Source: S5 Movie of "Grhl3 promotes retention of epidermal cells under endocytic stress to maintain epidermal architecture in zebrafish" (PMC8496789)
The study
The authors use live imaging, knockdown and mutants in zebrafish embryos to ask what happens to epidermal cells that round up when the motor protein Myosin Vb (myoVb) is missing, and what part the transcription factor Grhl3 plays. The early epidermis has two layers: an outer periderm and a basal layer.

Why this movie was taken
It shows the grhl3 single knockdown (morpholino-injected embryo, myoVb not targeted), for comparison with movies of myoVb and double morphants. The view is the periderm of the head, cropped in time and frame. The single greyscale channel is most likely lynEGFP (cldnB:lynEGFP line; the caption does not name it), which marks cell borders and some intracellular membrane compartments. Each frame is a maximum intensity projection of a confocal stack, 97 s apart, 128 frames. The printed clock runs from 00:00 to 205:19 (min:s), about 3.4 h; the caption gives 36–38 hours post fertilization, which is shorter than the clock. Scale bar 20 µm.

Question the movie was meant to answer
How do the head periderm cells behave over time when grhl3 is knocked down, and does any cell leave the layer?

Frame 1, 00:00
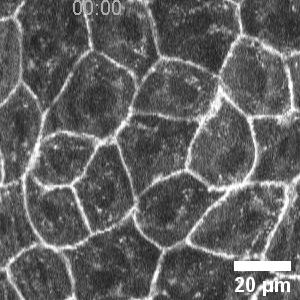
The periderm is the embryo's outermost barrier, a sheet of flat cells sealed to one another by tight and adherens junctions and resting on the basal epidermal layer. Each cell keeps its shape by balancing cortical tension, adhesion to its neighbours and membrane traffic. Myosin Vb carries recycling vesicles toward the plasma membrane along actin, and the background says cells round up without it. Grhl3 is a transcription factor that in other vertebrate epithelia promotes barrier differentiation, junction gene expression and wound repair. Here only Grhl3 is knocked down, so the movie tests whether its loss alone makes cells round up, leave, or lose cohesion.

At the start the sheet is intact. Membrane signal, probably lynEGFP, traces continuous borders that meet mostly at three-cell corners, with no gaps and no rounded cell. The cells are polygons roughly 20–35 µm across, and a cluster of smaller ones may be recent division products, though no division has been seen. Puncta inside the cells are probably endosomal or Golgi membranes, around darker areas that are likely nuclei. A few borders are thick and bright, which could mean slanted or folded contacts flattened by the projection rather than more membrane. Junction strength and barrier function cannot be judged from this marker.

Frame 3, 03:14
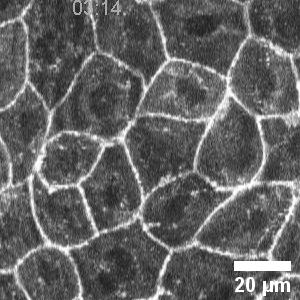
The sheet holds its organization while contacts and internal membranes keep remodelling. Every cell that can be followed keeps its neighbours, and none rounds up, divides or leaves. The cells move together by about 2–3 µm with little change in shape, so this is probably the embryo shifting or growing under the objective, not cells migrating past one another.

One contact changes within the first 97 s: the thick border on the upper flank of the teardrop-shaped cell thins to a sharp line with a faint band beside it. Meanwhile, the border between the central cell and its neighbour below becomes more ruffled. Such quick, local changes fit the earlier idea of tilted or folded membrane better than lasting membrane accumulation, though a small focus shift could contribute.

Inside the cells, puncta and short membrane streaks rearrange between frames, suggesting that vesicle traffic continues. This marker cannot identify the compartments or show whether Myosin Vb moves them.

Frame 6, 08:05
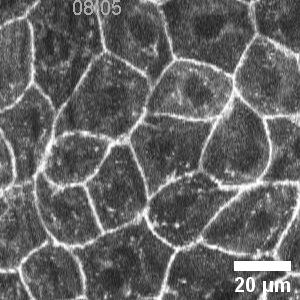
Without Grhl3, the sheet stays cohesive while cells adjust the shape of individual contacts. Each periderm cell that can be followed keeps its neighbours, and none rounds up, divides or leaves. The whole group shifts together by another 2 µm or so, which again fits movement of the embryo better than crawling.

The clearest adjustment is in the smallest, rounded-polygon cell of the central cluster. Its lower border, pulled into a sharp, bright corner at 03:14, relaxes over about five minutes into a smooth arc, leaving a faint tuft of membrane over the neighbour below. Probably a local pull or fold is easing as cortical tension evens out, though a tilting contact could look similar. The cell does not shrink noticeably, so this is not the start of extrusion.

The central cell's lower border stays ruffled, so that folding outlasts a single frame. Internal puncta keep rearranging, consistent with continuing membrane traffic.

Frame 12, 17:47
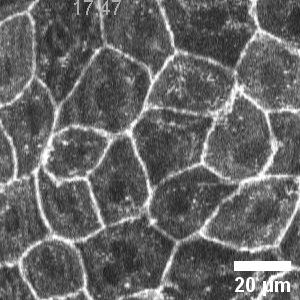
The knockdown sheet remains cohesive, and its contacts flex reversibly rather than progressing toward rounding or extrusion. Every cell that can be followed keeps its neighbours and roughly its size, while the group shifts together by another 2–3 µm, again mostly embryo movement.

The central cell's ruffled lower border stays uneven until about 14:33, then becomes a thin, nearly straight line by 16:10, so that slack or folded membrane has probably been drawn out by tension. Other contacts go the opposite way: the teardrop cell's upper flank is again a broad, ragged band. The smallest cell's lower border also has its sharp corner back, so the relaxation I described at 08:05 was temporary.

A fine membrane streak intermittently extends from a contact into the cell below the central one. It could be a thin overlap between neighbours or a surface fold; slight focus changes may help it come and go. Nothing here yet suggests that losing Grhl3 alone destabilizes the layer.

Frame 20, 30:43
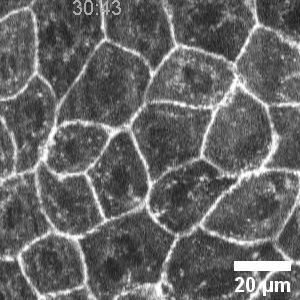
The Grhl3-depleted periderm remains a stable, cohesive sheet: over another 13 minutes every cell that can be followed keeps its neighbours and its flat polygonal outline, and none rounds up, divides or leaves. The smallest cell also keeps its area and its sharply angled lower border, so its small size still looks like a stable feature rather than the start of extrusion. The whole group shifts by about 2–3 µm, again probably embryo movement.

The teardrop cell's ragged upper flank narrows by 19:24, broadens at 29:06 and narrows again by 30:43. Nuclear outlines and borders in other cells change at the same times, so I gave too much weight to tension earlier; much of this flicker is probably a shift in the depth captured.

In the large cell below the teardrop cell, a membrane cluster is compact from 19:24 to 25:52, then looser at 29:06. It is probably an endosomal or Golgi compartment being rearranged, though depth could contribute.

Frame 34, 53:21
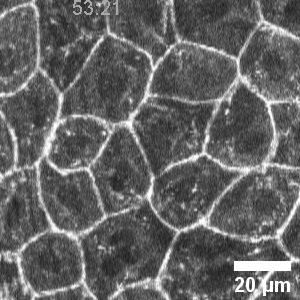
The Grhl3-depleted periderm keeps its architecture for another 23 minutes. Every cell that can be followed keeps its neighbours and a broadly similar area, including the smallest cell, and none rounds up, divides or leaves. Adhesion and cortical tension therefore still balance well enough to hold the sheet together, although this does not test whether its barrier is sealed. The group shifts by about 2 µm, again probably embryo movement.

The cell above the central one loses its dark nuclear outline at 42:02, regains it at 45:16 and loses it again by 50:07, so captured depth is still fluctuating. At 42:02 and 50:07–53:21, a faint line runs clearly beneath the central cell's upper border. It is probably a sloping contact, a fold or an underlying basal-cell edge, rather than a new junction. A compact membrane spot inside the teardrop cell, clear from 50:07, may be endosomal, but depth prevents me from calling it accumulation.

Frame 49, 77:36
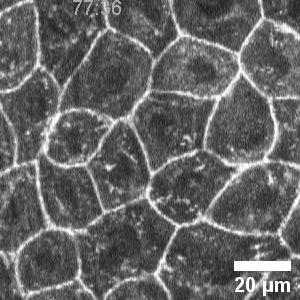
The Grhl3-depleted periderm stays cohesive. Over another 24 minutes, every cell that can be followed keeps its neighbours, and none divides or leaves. The group shifts by about 2 µm, again probably embryo movement.

The smallest cell changes most in shape. Its lower corner persists until about 64:40, softens by 69:31 and becomes a smooth arc by 77:36, while its flank against the elongated cell now bows outward. The cell is rounder in outline but not smaller, so cortical tension or pressure has probably shifted locally. This is not yet extrusion, and the same corner has relaxed and returned before.

Internal membranes keep reorganizing: a curled cluster near the central cell's lower border is clear at 74:22 and 77:36, and the elongated cell holds a compact bright patch from 69:31. These are probably endosomal or Golgi membranes clustering, though depth still fluctuates. The teardrop cell's compact spot fades in and out and is gone by 74:22, so it was not lasting accumulation.

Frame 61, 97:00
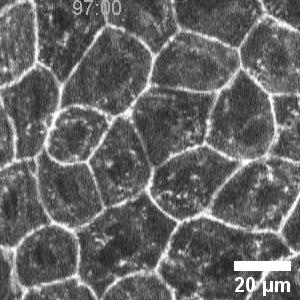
The Grhl3-depleted periderm still holds together as a sheet: over another 19 minutes every cell that can be followed keeps its neighbours and roughly its area, and none divides or leaves. The group shifts by only 1–2 µm, probably embryo movement.

The smallest cell has not progressed toward rounding up. Its lower edge stays a smooth arc, but the flank that bowed into the elongated cell is nearly straight again and its area is unchanged, so cells on both sides probably keep trading small differences in tension.

Internal membranes reorganize most. The central cell's curled cluster breaks up by 84:04, leaving scattered puncta near its teardrop-cell side, as expected if endosomal or Golgi membranes were dispersing; the elongated cell's bright patch also fades. The line beneath the central cell's upper border now recurs from 80:50 to 97:00, so a lasting fold, sloping contact or basal-cell edge is likely. The dimming of the central–elongated border at 97:00 probably reflects captured depth, since it brightened and faded earlier.

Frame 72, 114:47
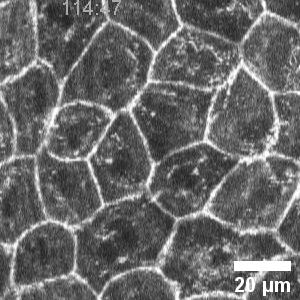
One of the largest cells in the Grhl3-depleted periderm now appears to enter mitosis, while the sheet around it stays cohesive. The large flat cell beside the branched-cluster cell shows a dark nuclear area, partly hidden by the scale bar, through 97:00. That area is gone at 98:37, although its surroundings are captured at a similar depth, and it does not return. Puncta then multiply and from 106:42 crowd the cell's middle, as expected if the nuclear envelope has broken down and Golgi or endosomal membranes have dispersed. Chromosomes are unlabelled, and the cell keeps its flat outline.

Every cell that can be followed keeps its neighbours, and none rounds up, divides or leaves; the smallest cell keeps its smooth lower arc. The group shifts by only 1–2 µm.

Other changes alternate together. Puncta in the cell above the central one fade at 106:42–108:19 as the teardrop cell's ragged flank narrows, then both return, so these mainly reflect captured depth. The branched-cluster cell keeps its cluster and a compact spot through both states, and the cell below the teardrop cell keeps a hooked streak running inward from its upper contact, perhaps a fold or overlap.

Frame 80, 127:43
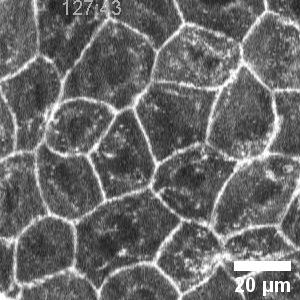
The periderm now appears to be dividing one of its own cells while staying sealed. The large flat cell beside the branched-cluster cell, which lost its nuclear outline at 98:37, keeps its outline until 121:15. Its lower border is drawn up to a small point at 122:52 and a deeper one at 124:29, when bright membrane gathers across the cell's middle. By 126:06 the upper border has folded into a sharp notch, and by 127:43 only a narrow, bright waist joins two lobes. Ingression from opposite sides within about five minutes, beginning on one side, fits cytokinesis, presumably driven by an actomyosin ring. Chromosomes are unlabelled and separation is not complete, so this remains an inference; a local contraction is the main alternative.

Puncta crowd the cell's middle at 121:15–122:52, about 25 minutes after the nuclear outline went, which is a plausible interval for mitosis. The cell never visibly rounds up or leaves the layer.

Its neighbours are dragged inward without gaps: the cell above extends a corner toward the notch, and the contact below lengthens. Adhesion therefore withstands the pull despite the Grhl3 knockdown. The smallest cell keeps its neighbours and does not shrink.

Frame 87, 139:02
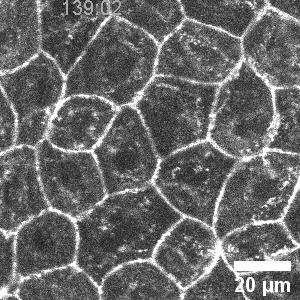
The dividing periderm cell now looks like two daughters still held together at a very small contact, which strengthens the cytokinesis reading over a local contraction. The waist tightens to a bright knot by 132:34 and stays pinched through 139:02, with a rounded-polygon lobe on either side and neither re-merging. The contact is only about 3 µm long. Probably the actomyosin ring has closed around a midbody, although final abscission cannot be resolved. Puncta gather on both sides of the knot, especially at 135:48–139:02, as expected if vesicles are delivering membrane to the new interface; the image becomes grainier from 132:34, so their number is uncertain.

Neighbours above and below follow the furrow with pointed corners and no visible gap, so adhesion accommodates the division despite the Grhl3 knockdown. No cell leaves the layer, and the smallest cell keeps its area and neighbours.

The branched-cluster cell still shows its dark nuclear area, but its bright membrane clusters thin out into scattered puncta toward 139:02.

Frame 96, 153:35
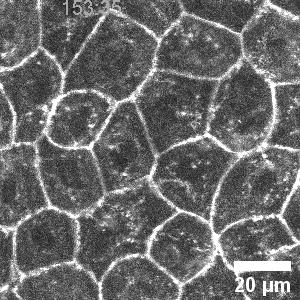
The first division holds its pinched stage while a second large cell appears to enter mitosis. The branched-cluster cell, next to the new daughters, has a dark nuclear area until 143:53. That area breaks up by 148:44 while puncta gather near the cell's middle, the same sequence the first mother showed before it furrowed. Breakdown of the nuclear envelope is the likely cause, although chromosomes are unlabelled.

The first two daughters stay separate and sealed to each other and to their neighbours. The bright knot between them persists through 153:35, and their contact, about 3–4 µm long, has barely lengthened. Neither abscission nor the state of the new junction can be resolved. Neither daughter rounds up out of the layer, so despite the Grhl3 knockdown this division ends with cells retained.

In the cell below the central one, a curved line is sharp at 142:16–145:30, faint at 148:44–151:58, then back at 153:35. It clears when the teardrop's ragged flank thins, so it probably lies at another depth. It could be a fold, a basal-cell edge or a neighbour's projection under this cell, and is not a new junction. The smallest cell keeps its area and neighbours.

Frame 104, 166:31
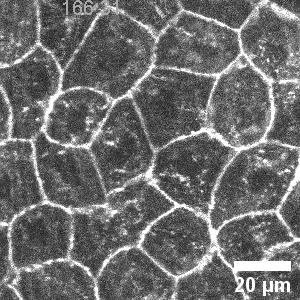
A second periderm cell may be starting to contract: the branched-cluster cell's upper border is drawn inward where it meets the elongated cell and its left-hand neighbour. At 153:35 that border ran diagonally. By 164:54 it is ragged and sagging, and by 166:31 it forms a notch a few micrometres deep, with bright membrane trailing inside. The neighbour's corner follows without a gap, so adhesion again holds. This cell lost its dark nuclear area about 20 minutes ago, and the earlier division also began with a notch on one side, so this is probably an early cytokinetic furrow. The opposite border has not clearly ingressed, however, and a local contraction or fold remains possible.

The earlier daughters stay in the layer, and their contact has lengthened from about 3–4 to 5 µm, so a junction between them is probably beginning to extend behind the bright knot.

In the cell below the central one, the curved line persists through 163:17 and breaks into bright fragments by 166:31. Internal membrane is therefore as plausible as a fold, a basal-cell edge or a neighbour's projection. The smallest cell is unchanged.

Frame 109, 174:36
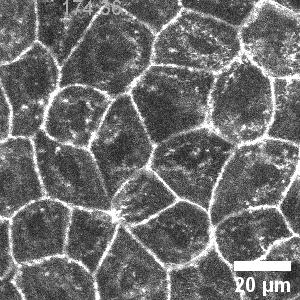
The branched-cluster cell is now dividing within the sheet, because its opposite border has come in as well, as a cytokinetic furrow should. The upper notch deepens at 168:08 and the lower border is pulled several micrometres toward it. At 171:22 a bright knot marks the upper side, but a gap of about 4–5 µm still separates it from the tip of the lower border; by 174:36 the two nearly meet, leaving two similar-sized lobes. Closure over about eight minutes from the first notch, weighted to one side, fits an actomyosin ring drawing shut. Abscission is not resolved and chromosomes are unlabelled.

Fine membrane streaks fan out from the knot into the lobe beneath the elongated cell. They could be surface folds drawn by the ring, or vesicles lined up along spindle-remnant microtubules.

The cells above and below stretch pointed corners to the knot, and a corner of one earlier daughter is dragged alongside, with no lasting gap. Adhesion thus bears a second division beside the first despite the Grhl3 knockdown. The earlier daughters stay joined by a contact now about 5 µm long, and no cell leaves the layer; the smallest cell is unchanged.

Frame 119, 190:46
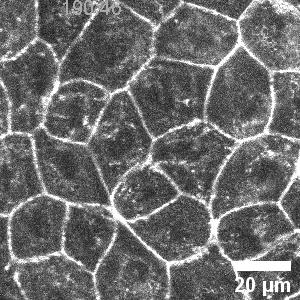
The second division has finished pinching and its daughters are beginning to share a short contact. Their own contact is about 2 µm from 176:13 to 187:32 and reaches about 3 µm by 190:46. The thick bright bar that runs on from the knot, visible since about 181:04, is longer, roughly 6 µm, because its far part is a contact of about 3 µm between the daughter beneath the elongated cell and the neighbour below. Adhesion has probably begun to spread outward from the midbody site, though overlapping membranes could look similar and abscission remains unresolved. The fan of streaks breaks into scattered puncta by about 181:04, as expected if ring-drawn folds relaxed or spindle-remnant microtubules disassembled.

The first pair's contact has grown into a bright bar of about 5–6 µm. All four daughters remain flat and flush with their neighbours, so both divisions add cells without loss from the layer. The smallest cell does not shrink.

The teardrop's upper flank is smoother from 179:27, even when puncta reappear in neighbouring cells at 187:32, so captured depth may not explain all of its earlier raggedness. Moving basolateral projections, described in another grhl3 morphant of this study, are a possible contributor.

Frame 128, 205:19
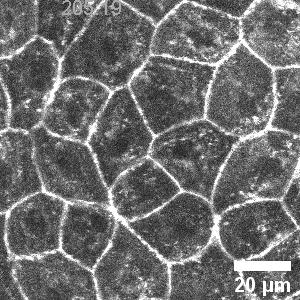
The Grhl3-depleted periderm ends the movie as a continuous sheet, with its new daughters settling in. Between the second pair, the contact reaches about 4 µm by 192:23 and then holds, while the thick bar around it narrows between about 189:09 and 195:37. Overlapping or folded membrane has probably been drawn into a tighter junction, although abscission remains unresolved. The first pair's contact stays at about 6 µm, nearly twice its length just after pinching, so a junction has probably been extending there too. All four daughters stay flat and joined to their neighbours.

Inside the teardrop cell, puncta sharpen near its lower flank from 194:00 and persist, perhaps as clustered endosomes or surface folds. Its upper flank turns ragged again around 195:37–198:51, so the earlier smoothing was not lasting. Puncta also sharpen in the cell above the central one, so captured depth contributes.

The smallest cell never shrank or left; its area instead rose by about a tenth over the movie. Across 3.4 hours, reduced Grhl3 alone neither visibly rounded up nor expelled a followed cell in this field, and two apparent divisions were accommodated. Knockdown strength and barrier sealing remain untested here.

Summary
The periderm is a sealed sheet whose flat cells balance cortical tension, adhesion and membrane traffic. With Grhl3 knocked down, followed cells stayed polygonal and attached from 00:00 to about 121:00. Small contacts flexed and internal membranes rearranged, although captured depth also alternated. The smallest cell's lower corner relaxed and returned, then smoothed again by 77:36; the cell did not shrink, and grew by about a tenth over the movie.

Two neighbouring cells then apparently divided within the sheet. Each first lost its dark nuclear area, at 98:37 and between 143:53 and 148:44, and its puncta spread and crowded inward. Furrows followed about 20–25 minutes later. The first began from the lower border at 122:52 and left a narrow waist by 127:43; the second notched from the upper border at 166:31 and nearly closed by 174:36. An actomyosin ring probably drove both, though neither chromosomes nor actomyosin is labelled. Surrounding cells stretched pointed corners to each pinch without a lasting gap. The first pair's contact lengthened from about 3 to 6 µm, the second's from about 2 to 4 µm. All four daughters remained in the layer, so adhesion accommodated both divisions despite the knockdown.

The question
In this field, Grhl3-knockdown periderm cells stay flat, cohesive and able to divide, and no followed cell rounds up or leaves. Comparing 00:00, 30:43 and 114:47 shows the stable sheet; 153:35 and 205:19 show daughters retained after division. The smallest cell, the likeliest extrusion candidate, persists throughout. In the study's double-morphant movie, by contrast, cells round up and a hole opens within about 35 minutes.

The movie answers clearly for these cells over 3.4 hours, but only partly for the knockdown in general. It is one cropped field of one embryo, cells at its edges drift out, and knockdown strength is not shown. It cannot show what Grhl3 does in cells lacking Myosin Vb; that needs the myoVb and double morphants.

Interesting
1. The dividing cells never visibly round up, and their outlines change only when they furrow. Periderm may divide flat to protect the barrier. I am fairly confident of the outlines but not of height, which the projection hides. Histone and membrane labels with side views, in controls too, would test this.

2. The teardrop cell's ragged flank and the recurring lines inside neighbouring cells could be basolateral projections. Another movie of this study describes moving ones in grhl3 morphants, and its control shows mostly smooth borders; younger wild-type periderm also carries basolateral membrane ruffles (PMC4169241). Grhl3 loss might therefore loosen lateral contacts below a sheet that still looks intact. This is speculative, since the flank's width rises and falls with captured depth. Side views, with E-cadherin labelled and single cells marked, would test it.

3. The two divisions are adjacent, about 45 minutes apart, and both mothers were among the larger cells. Stretch from the first could have promoted the second, but the second mother lost its nuclear outline only about 20 minutes after the first pinch, and two events may be coincidence. Wild-type periderm proliferates little after 36 hours (PMC4169241), so whether Grhl3 loss prolongs division is worth asking. Mapping many divisions with a cell-cycle reporter in morphants and controls, or stretching the sheet locally, would test this.

